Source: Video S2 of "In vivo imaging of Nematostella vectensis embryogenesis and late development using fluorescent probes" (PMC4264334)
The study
The authors inject mRNA for fluorescent probes into eggs of the sea anemone Nematostella vectensis and film the living embryos by confocal microscopy, to test how useful the probes are for following cells during development.

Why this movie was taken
It shows one whole living embryo, described as blastula stage, carrying two probes at once. Left, cyan: Lifeact-mTurquoise2, a small peptide that binds filamentous actin (F-actin), fused to a cyan fluorescent protein. Right, yellow: EB1-mVenus, a protein that tracks the growing plus ends of microtubules, fused to a yellow fluorescent protein. Both panels show the same embryo; the two channels were recorded in sequence. No gene was knocked down and no drug was added. Embryos were at room temperature during imaging. The frame interval, total duration and scale are not stated for this movie.

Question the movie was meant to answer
Where is each probe found in the embryo's cells, and does its distribution or brightness change over time as the embryo develops?

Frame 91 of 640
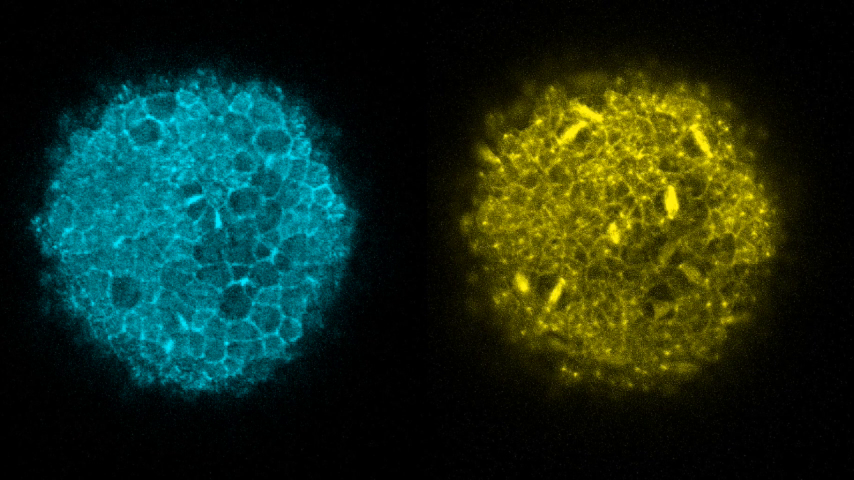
This Nematostella blastula is a hollow ball, its wall a single epithelial layer of cells that divide repeatedly without adding much volume. In such cells, actin beneath the membrane shapes the surface and anchors junctions, while microtubules build the spindle that separates chromosomes. Here Lifeact-mTurquoise2 reports F-actin and EB1-mVenus reports growing microtubule ends, so the movie can test how both systems are reorganised as cells divide and development proceeds.

At this moment the epithelium is dividing asynchronously. EB1 concentrates in spindle-shaped bodies in a scattered minority of cells, because a spindle packs many growing plus ends into a small space; several lie in the plane of the sheet, which would keep both daughters in the layer. Several match rounded cells whose Lifeact forms a rim around a dim interior, the cortical shape expected in mitosis. Non-dividing cells carry EB1 as a fine honeycomb along their borders, so growing ends probably reach the lateral cortex, plus small spots that may be centrosomes or ciliary bases. Below and right of centre, cells already hold only about two-thirds of the EB1 signal seen at upper left. Elsewhere Lifeact marks polygonal borders, and its grainy patches are probably apical cortex caught in a grazing section. One short, intense Lifeact bar separates two dim halves with no spindle between them, probably a fresh contact between daughters.

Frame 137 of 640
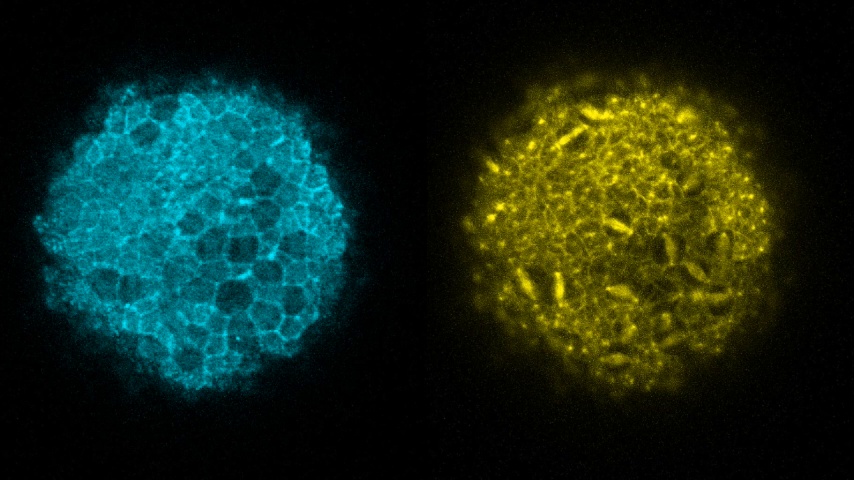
Individual cells are now completing the mitotic cycle while others enter it, so the epithelium remains asynchronous. In two cells of the upper half, the EB1-rich spindle lengthens, dims in the middle and then disperses, as expected in anaphase and telophase. A bright Lifeact bar then appears across each former spindle axis, probably actin at the furrow or the new contact between daughters. This supports the earlier reading of such bars; the older ones near the centre have faded, so the enrichment seems transient.

Meanwhile, paired EB1 spots in the lower half give way to small spindles. They are probably separated centrosomes nucleating microtubules, which argues that at least some spots are not ciliary bases. More spindles now occupy dim, rounded cells there. The central spindle lengthens and turns within the sheet without dividing, possibly because cortical motors pull on its astral microtubules. Spindle assembly and rotation thus outlast its collapse, which takes only a few frames.

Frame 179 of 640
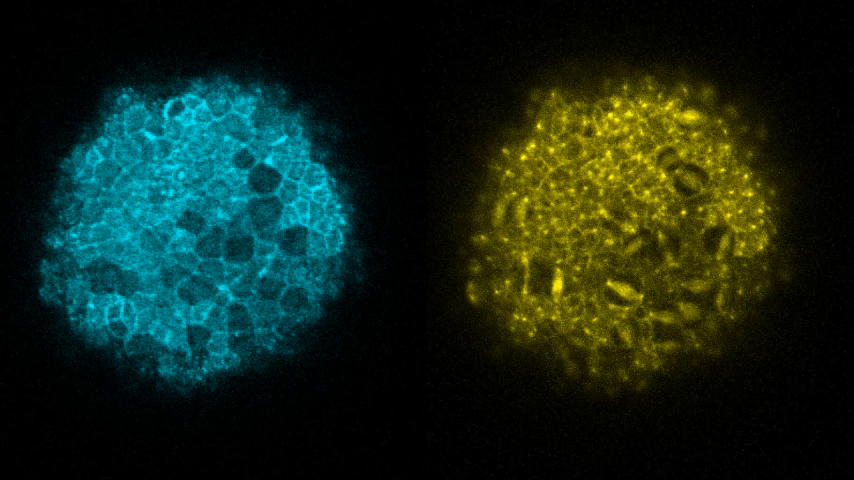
The epithelium keeps dividing cell by cell, and the clearest event is one cleavage seen nearly from start to finish. A large, rounded, Lifeact-dim cell in the lower half splits into two small dim daughters within a few frames. A bright F-actin line then forms between them and contracts into a knot beside the neighbouring junctions, probably ring actin being rebuilt as a new junction. Near the top, two EB1 spindles disperse and a Lifeact bar follows, the same sequence.

Other cells spend much longer in mitosis. Of the lower-left pair, one spindle turns parallel to its neighbour and then thins to a fine line, perhaps late anaphase, though no furrow shows yet; the other stays compact. Slow chromosome attachment or checkpoint release could explain such waiting. The central cell ends its long wait in the last few images: its spindle stretches, thins in the middle and opens into two separated bright ends, as expected when anaphase pulls the poles apart, although the cell has not yet pinched. At upper right, a spindle sharpens within EB1-poor cytoplasm, as its long-dim Lifeact cell predicted.

One actin bar above centre persists for most of this interval, so this enrichment can outlast cleavage considerably.

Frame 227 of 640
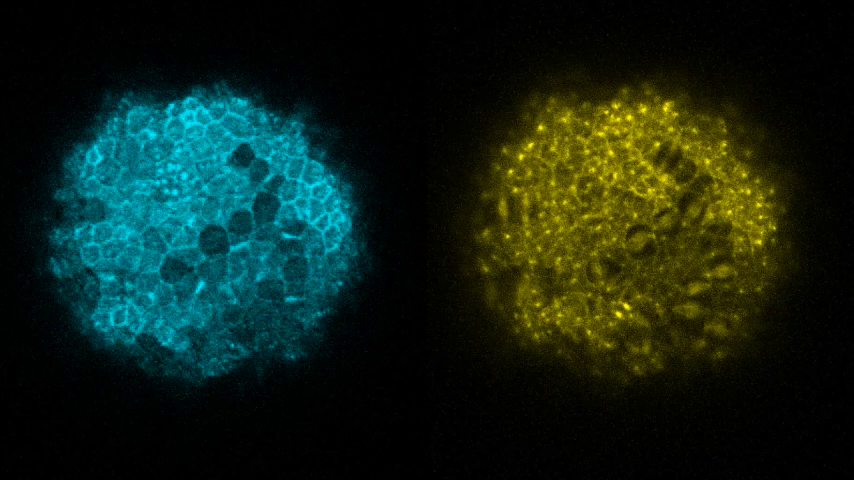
Several cells held in mitosis now finish it, so their delay was a wait rather than a permanent arrest. At lower left, the thin spindle resolves into two EB1 spots, probably the separated poles, as a Lifeact bar forms between them, confirming late anaphase. Its compact neighbour holds, then lengthens and vanishes within a few frames, and its dim cell becomes two. The central cell pinches early and gains a short actin bar. The upper-right and lower-central spindle cells also divide, the latter leaving a fresh actin bar. Both upper-right daughters keep their mother's EB1-poor cytoplasm, so a low probe level seems to be inherited at division.

Just below the centre, one dim cell halves before F-actin brightens between its daughters; that bar is still present much later. Actin probably accumulates as the ring is rebuilt into a junction, which then matures slowly.

A diagonal row of cells now rounds and dims in Lifeact, and spindles appear in several of them, while upper-left cells mostly keep interphase-like outlines. Division is thus locally clustered, possibly because neighbouring sister lineages share cycle timing.

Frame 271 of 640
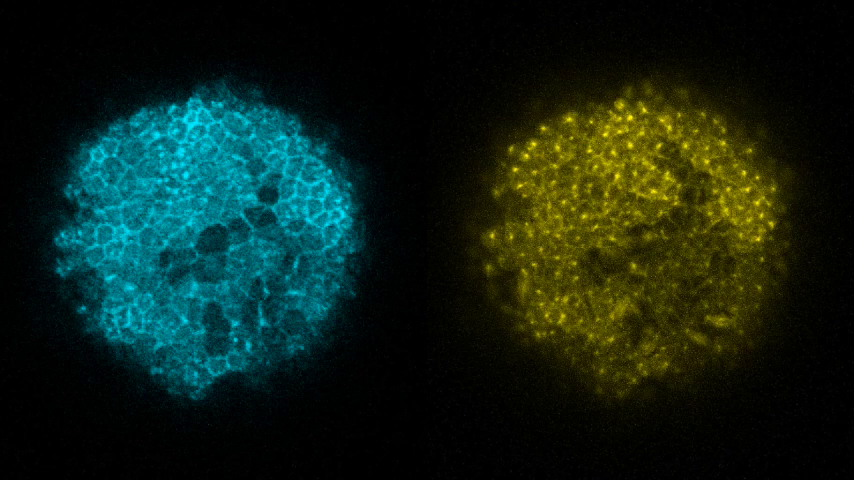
The clustered divisions now reach cytokinesis, though neighbours do not divide in strict sequence. In the diagonal row, a middle cell elongates and splits first, and F-actin then brightens between its daughters. The cells at the two ends follow within the last few frames. The large cell between them, which already held a clear spindle earlier, is still undivided, so proximity gives only loosely shared timing and each cell probably satisfies its own spindle checkpoint. EB1 spindles in the row have mostly dispersed, as expected when microtubules reorganise at mitotic exit.

Toward the lower right, other rounded cells split and leave fresh Lifeact bars. One older bar there persists throughout, while the one beside the row fades into an ordinary border, so junction maturation also varies.

Upper cells stay interphase-like, many with a discrete EB1 spot, a centrosome or ciliary base. The embryo's lower margin becomes notched, perhaps local bending of the epithelium, though rotation or a focal shift could contribute.

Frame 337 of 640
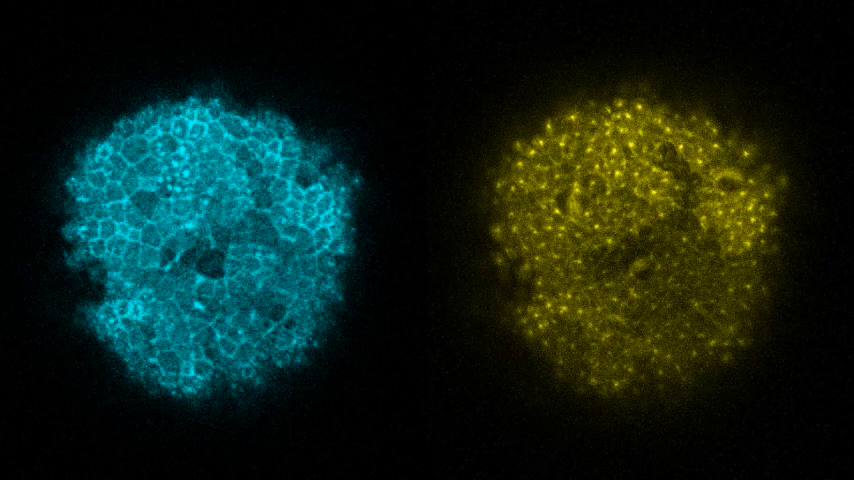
The lower half is finishing its wave of division and returning to interphase, while mitosis starts in the previously quiet upper region. The large, delayed cell of the diagonal row divides early in this interval. A Lifeact bar then marks the new contact between its daughters and fades only near the end. Its left neighbour splits much later, as its spindle disperses, but the cell beside that one still holds a compact spindle in a dim, rounded body. Neighbours therefore keep separate clocks at mitotic exit.

Lower down, the remaining spindle cells divide. One new contact condenses into a bright F-actin knot, and small, scattered EB1 spots replace the spindles, probably as centrosomes resume interphase arrays.

At upper left, a cell loses Lifeact brightness as an EB1 spindle forms in it. At upper right, EB1 outlines an oval, perhaps an early spindle, in a Lifeact-dim gap.

The notch at the lower margin has filled in, but the left margin now sinks into a dark pit around a Lifeact-dim cell that keeps its spindle for most of the interval, and the upper-right margin begins to dip beside the EB1-outlined oval. Indentations thus come and go next to rounded, mitotic cells. Local bending or rounding would do this; tilt could contribute.

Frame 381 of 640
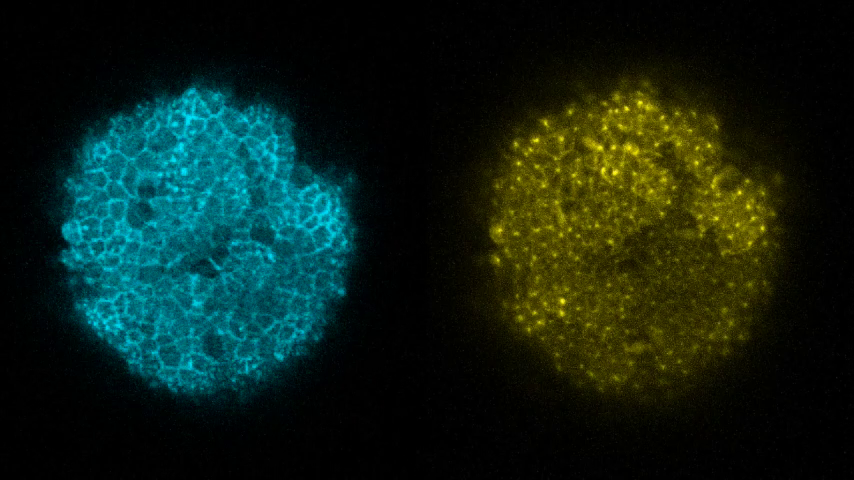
The longest-waiting cell of the diagonal row finally leaves mitosis. It stays rounded and Lifeact-dim for about half the interval, then its EB1 spindle disperses as the body elongates and pinches in two. F-actin brightens into a bar between the daughters only afterward, again placing visible enrichment after shape change; a thinner early ring could be below detection.

The upper-left cell likewise holds a clear spindle in a widening dim body. The spindle then stretches and parts into two poles, and the cell becomes two small dim daughters aligned with its long axis, with no bright bar yet. As it leaves mitosis, the neighbour on its flank dims and gains its own EB1 rod, apparently entering. Near the lower margin another cell dims and gains a small spindle, and a cell right of centre has just dimmed. EB1 foci brighten in some upper-central cells, possibly as centrosomes recruit more microtubules before division.

At upper right, the EB1-outlined oval persists without dividing, now a rounded bulge beside a deepening indentation. The left-margin indentation closes meanwhile, so these contours are reversible, probably reflecting local cell rounding or bending.

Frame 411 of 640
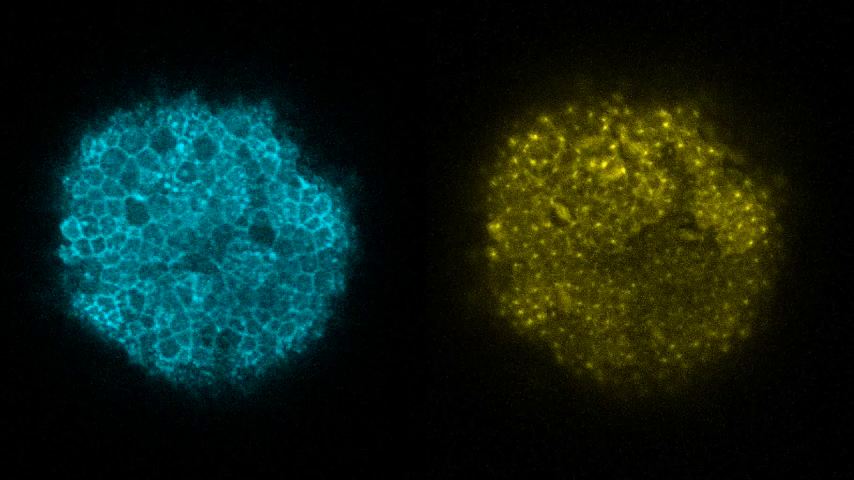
Mitotic entry now spreads through the upper epithelium. Several interphase-like cells near the top become broad, round and Lifeact-dim, most obviously toward the end, while EB1 gathers into coarse, elongated patches nearby, probably early spindles. This dimming probably combines cortical rounding with a change in focal level through the cell.

At upper left, the two new daughters shrink from view and regain cortical signal within a few images, and F-actin brightens along the contact below the upper one. The neighbour that had begun to dim beside them rounds up and keeps a clear spindle to the end, so one cell enters mitosis directly alongside another leaving it. The dim cell right of centre also now holds a spindle.

At the centre, the recent daughters regain Lifeact signal and their shared bar fades, as they return to interphase. The lower-margin cell loses its spindle early and by the end is reduced to a small dim body, so it has probably divided, while its dim neighbour develops a faint spindle-like EB1 body of its own.

The upper-right indentation fills rapidly near the end, its EB1-outlined bulge no longer distinct and a bright F-actin line forming where it closes. This again suggests reversible bending or rounding, although a focal shift could contribute.

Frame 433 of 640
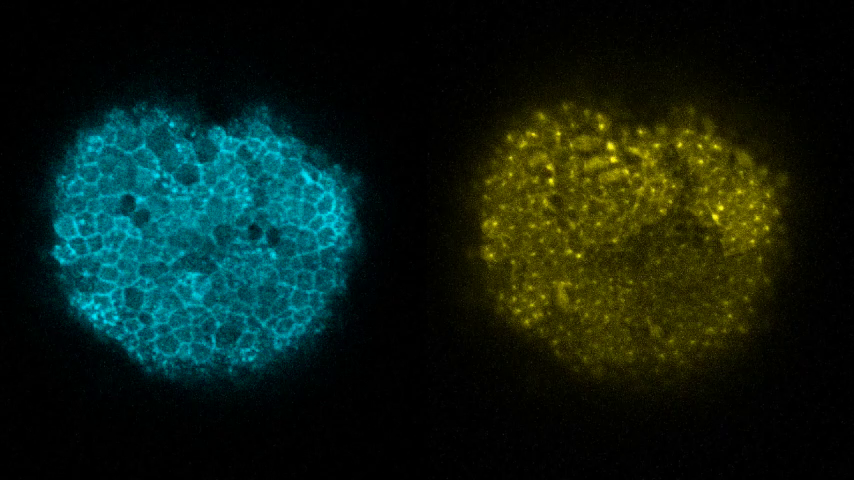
Two cells that were waiting in mitosis now divide, both within the plane of the sheet. Right of centre, the rounded, Lifeact-dim cell elongates, narrows at its middle and becomes two small round bodies, the constriction taking only a few frames. At upper left, the EB1 spindle thins along its axis, then disperses as that cell splits too, which confirms it was awaiting anaphase. Neither pair has a bright F-actin bar yet, again suggesting that strong enrichment follows furrowing. The gap between the daughters has ordinary Lifeact signal, perhaps from cortex lying above or below the focal plane.

The broad, dim upper cells remain undivided while elongated EB1 bodies sharpen among them, so this group is probably held before anaphase. A notch forms at the top margin beside them, consistent with rounding or local bending.

Near the lower margin, a bright F-actin bar forms beside the small body left by the presumed division, then that body fades, as expected when a new contact matures. The dim cell on the other side of the bar holds a clearer spindle-like EB1 body and waits. At right, paired EB1 foci brighten, possibly maturing centrosomes.

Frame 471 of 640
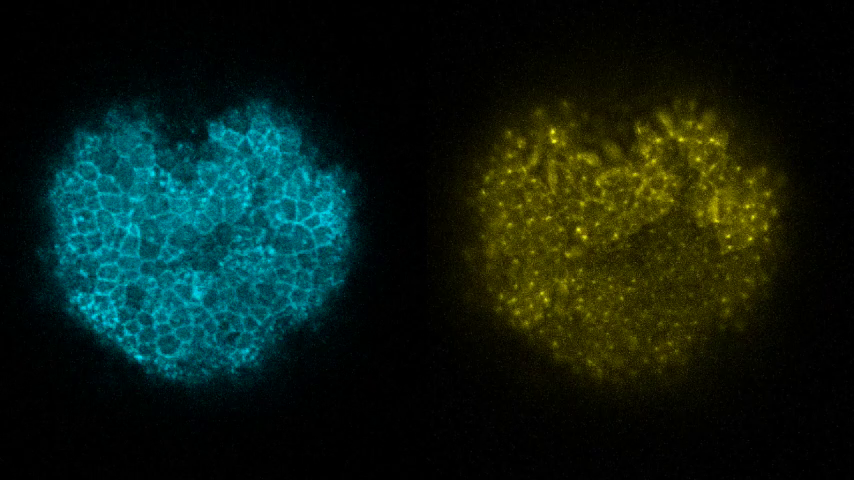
The upper epithelium now bends inward while its cells are in mitosis. The broad, Lifeact-dim group darkens steadily and drops out of the focal plane as the notch deepens, leaving a heart-shaped outline. EB1 bodies still line the notch, and elongated ones now appear in the flanking lobes, several fanning out toward the margin at upper right, so mitotic entry is probably spreading sideways. Other work describes early Nematostella blastulae oscillating at the animal pole until division synchrony is lost [PMC4581490]. Divisions here are already asynchronous, so this bend could be a late, local version of that movement or a separate response; mitotic rounding and loosened junctions could contribute. The deepening favours bending over a simple focal shift, though one plane cannot measure depth.

The two recent daughter pairs rejoin the sheet. F-actin brightens between the right-of-centre daughters almost immediately, and both pairs' dim bodies shrink from view within about 20 frames as ordinary cortical signal fills in, probably as the cells flatten and rebuild their apices. Near the lower margin, the cell waiting beside the earlier division loses its spindle and then becomes two dim parts with Lifeact between them, apparently late cytokinesis.

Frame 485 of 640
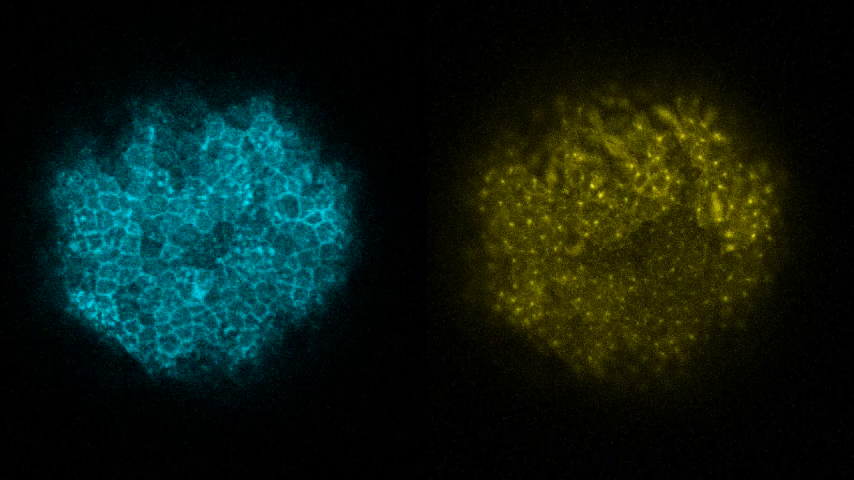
The inward bend is already relaxing where it began, while the neighbouring upper-left flank sinks. Mitotic cells return to the focal plane in the old notch: EB1 shows elongated, probably spindle-containing bodies crowding it by the end, whereas Lifeact stays faint there, as expected for rounded cells. The upper-left lobe meanwhile loses both signals step by step. Deformation thus seems to shift sideways into tissue where mitotic entry was spreading, probably as rounding cells change local tension, though tilt or focal drift could contribute.

Beside the refilling notch, an F-actin bar appears within a few frames and persists, either a new daughter contact or a lateral wall seen edge-on.

Left of centre, one cell becomes rounder and Lifeact-dim as a small curved EB1 structure sharpens there, possibly early spindle assembly. A rounded cell at right keeps its compact spindle throughout, still awaiting anaphase. Near the lower margin, the recent daughters' dim bodies regain cortical signal, consistent with return to interphase.

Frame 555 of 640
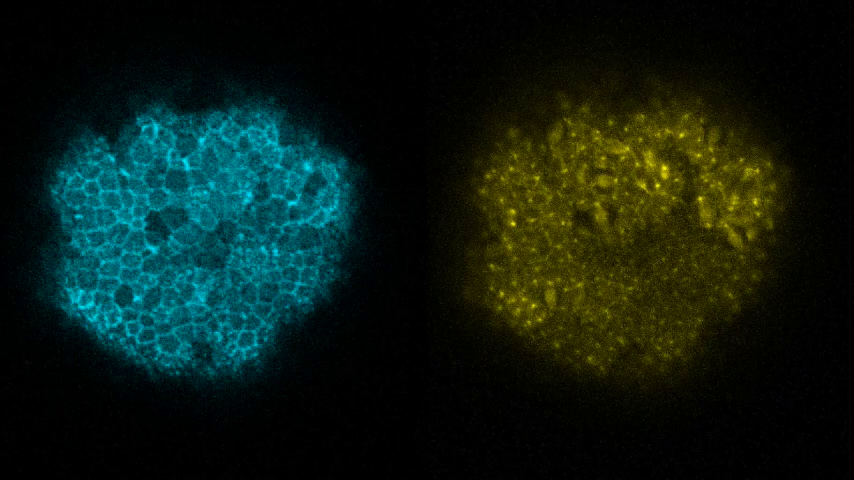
The upper epithelium completes another cycle of bending and relaxation while mitosis continues within it. The upper-left flank sinks further at first, then slowly returns to the focal plane, its cortical outlines almost continuous again by the end. The F-actin bar beside the older notch persists and lines a V-shaped crease as it fills, and a similar bar appears where the upper-left cleft closes. This favours edge-on walls or junctional actin along the fold over a simple daughter contact.

At right, the rounded cell with the long-lived spindle finally divides, and a bright F-actin bar forms between its two shrinking dim daughters; a neighbour splits soon after. New cells round up meanwhile. At lower left, one becomes sharply Lifeact-dim with a compact EB1 spindle, and it waits undivided. Above centre, another dims late around a spindle lying in the sheet. Bright EB1 foci also cluster nearby, probably centrosomes or spindle poles.

The dim body left of centre grows and carries a small EB1 body that fades late, leaving it dark in both probes. It has probably lost its spindle ahead of division, though sinking from focus remains possible. The elongated EB1 body beside it lies in a neighbour that is itself now round and dim, so is a second mitotic cell.

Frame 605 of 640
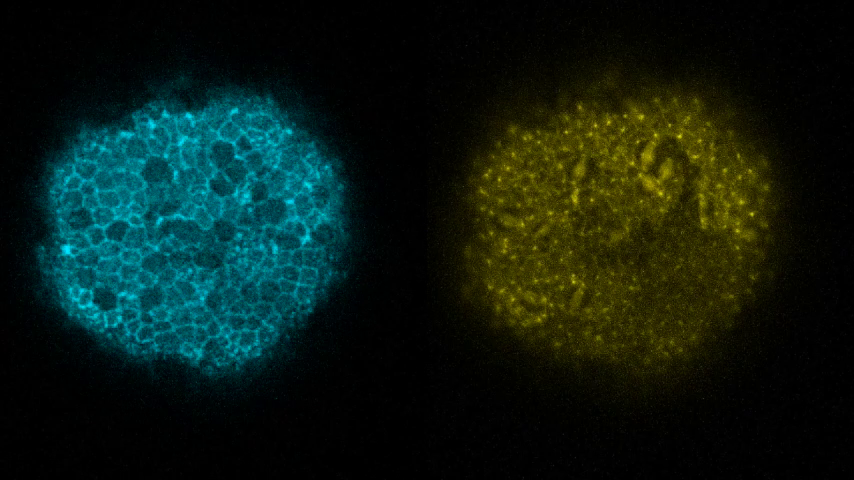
The upper epithelium flattens back out while division continues within it. Its creases fill, and the fold-associated actin bar fades as cells return to the focal plane, which supports reversible bending.

Above centre, the cell expected to be in mitosis becomes two small dim bodies around mid-interval. F-actin then brightens between them, probably as the daughters build their junction. The rounded cell beside them stays undivided and ends with an elongated EB1 body, probably a spindle. At lower left, the waiting cell also appears to divide, while a neighbour holds a spindle.

On the left flank, two cells newly round and dim around elongated EB1 bodies. One first carries a small F-actin dot, lost as rounding completes, perhaps an apical structure dismantled before mitosis. Above and right of centre, dim cells likewise surround a cluster of spindle-like EB1 bodies.

The dark body left of centre resolves into two small dark bodies early on, and F-actin brightens between them as they shrink. This matches the other divisions, so it was probably a cell in late cytokinesis rather than a gap. Its neighbour's spindle then lengthens and disperses as that body draws out and a curved actin line forms along it, probably a second division.

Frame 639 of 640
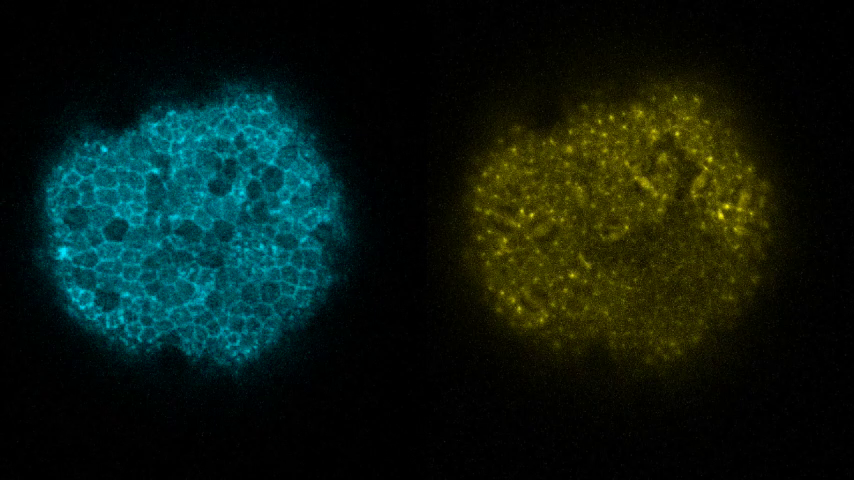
The epithelium is still dividing cell by cell as the movie ends, while its margin begins to fold again. Above centre, the cell waiting in mitosis elongates around mid-interval and becomes two small dim bodies as its EB1 spindle fades; these then begin regaining cortical Lifeact signal. The lower-left cell with a spindle divides too: its dim body lengthens, pinches into two small bodies and these shrink away. Both left-flank cells remain round and undivided around EB1 bodies, consistent with a wait before anaphase.

In the cluster above and right of centre, one dim cell breaks into smaller bodies, probably dividing, while its lower neighbour stays intact. On the right flank, EB1 foci brighten late among elongated bodies, probably poles of newly assembling spindles.

The upper-left notch deepens and another forms at the lower margin, so bending recurs in different places. Across the movie, both probes mainly change locally and reversibly with cell division and folding. In addition, EB1 has faded steadily to a little over half its starting level and Lifeact to about four-fifths, and the EB1 honeycomb along cell borders seen at the start is now inconspicuous beside single spots. Bleaching, probe turnover or focal level could explain both trends.

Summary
The blastula wall is an epithelium that keeps dividing while remaining a continuous sheet. Cells entering mitosis round up, and their interiors look Lifeact-dim, while EB1-rich microtubule ends gather in spindles, many lying within the plane of the sheet. The cell then elongates and splits, the spindle disperses, and F-actin often brightens between the daughters, probably as they build a junction.

Divisions are asynchronous but locally clustered: scattered at frame 91, along a diagonal row and in the lower half around 227–337, then in the upper epithelium from about 337. Some cells hold a spindle for tens of frames, whereas furrowing takes only a few. Each recorded image is held for about four frames, so furrowing spans one to three images. The length of mitosis probably depends mainly on the wait before anaphase.

The margin indents repeatedly beside rounded cells: at left and upper right around 309–403, then most deeply in the upper epithelium from about 433. That fold is deep near 471, shifts sideways by 485 and flattens by 605; notches form again by 639. Mitotic rounding may contribute, but one optical plane cannot measure depth or prove cause. In the companion phase-contrast view of the same embryo, the outer silhouette stays nearly circular, so the dents do not visibly reach its widest contour.

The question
The movie answers the location question clearly and the change question partly. Lifeact marks cell borders, grainy cortex and some daughter contacts (91, 227, 411). EB1 marks spindles, small foci that are probably centrosomes or ciliary bases, and, early on, a fine honeycomb along cell borders (91, 137). Both distributions change with the cell cycle: spindles form and disperse, and contact actin brightens then usually fades (227–381). The EB1 honeycomb gives way mostly to single spots by about 337; a change in focal level could contribute.

Embryo-wide EB1 signal falls steadily from the start, to about 56% of its initial level by 639, while Lifeact falls to about 82%. Bleaching, focal drift or probe turnover could explain this, so the movie does not establish a developmental change in expression.

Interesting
1. Strong F-actin enrichment usually becomes visible after cells pinch (227, 381, 433–471, 537–549). It may reflect junction building rather than ring contraction. The order recurs in several cells, but the lag is only one to a few images and a thin ring may be missed. Fast three-dimensional imaging with myosin and junction markers would test this.

2. Folding occurs near mitotic clusters (433–485) and recurs elsewhere (639). Rounding may soften or push on the sheet; the association is fairly convincing, causation uncertain. Other work describes early Nematostella blastulae oscillating at the animal pole until division synchrony is lost [PMC4581490]; here bending continues although divisions are asynchronous. Volumetric imaging, with mitotic entry blocked or junctions weakened, would separate bending from tilt and test the cause.

3. A patch right of and below centre is EB1-poor from the first frame, at about 0.55–0.65 of the upper-left level throughout, with an edge that follows cell borders (411–555). At upper right, EB1-poor cells divide into EB1-poor daughters, building a strip one cell wide (145–317). This pattern fits uneven inheritance of the injected probe by lineages better than a local loss of growing microtubules, although Lifeact is also somewhat lower there, so lower loading of both probes or imaging depth may contribute. An inert yellow control, a lineage tracer and tubulin staining would distinguish these.

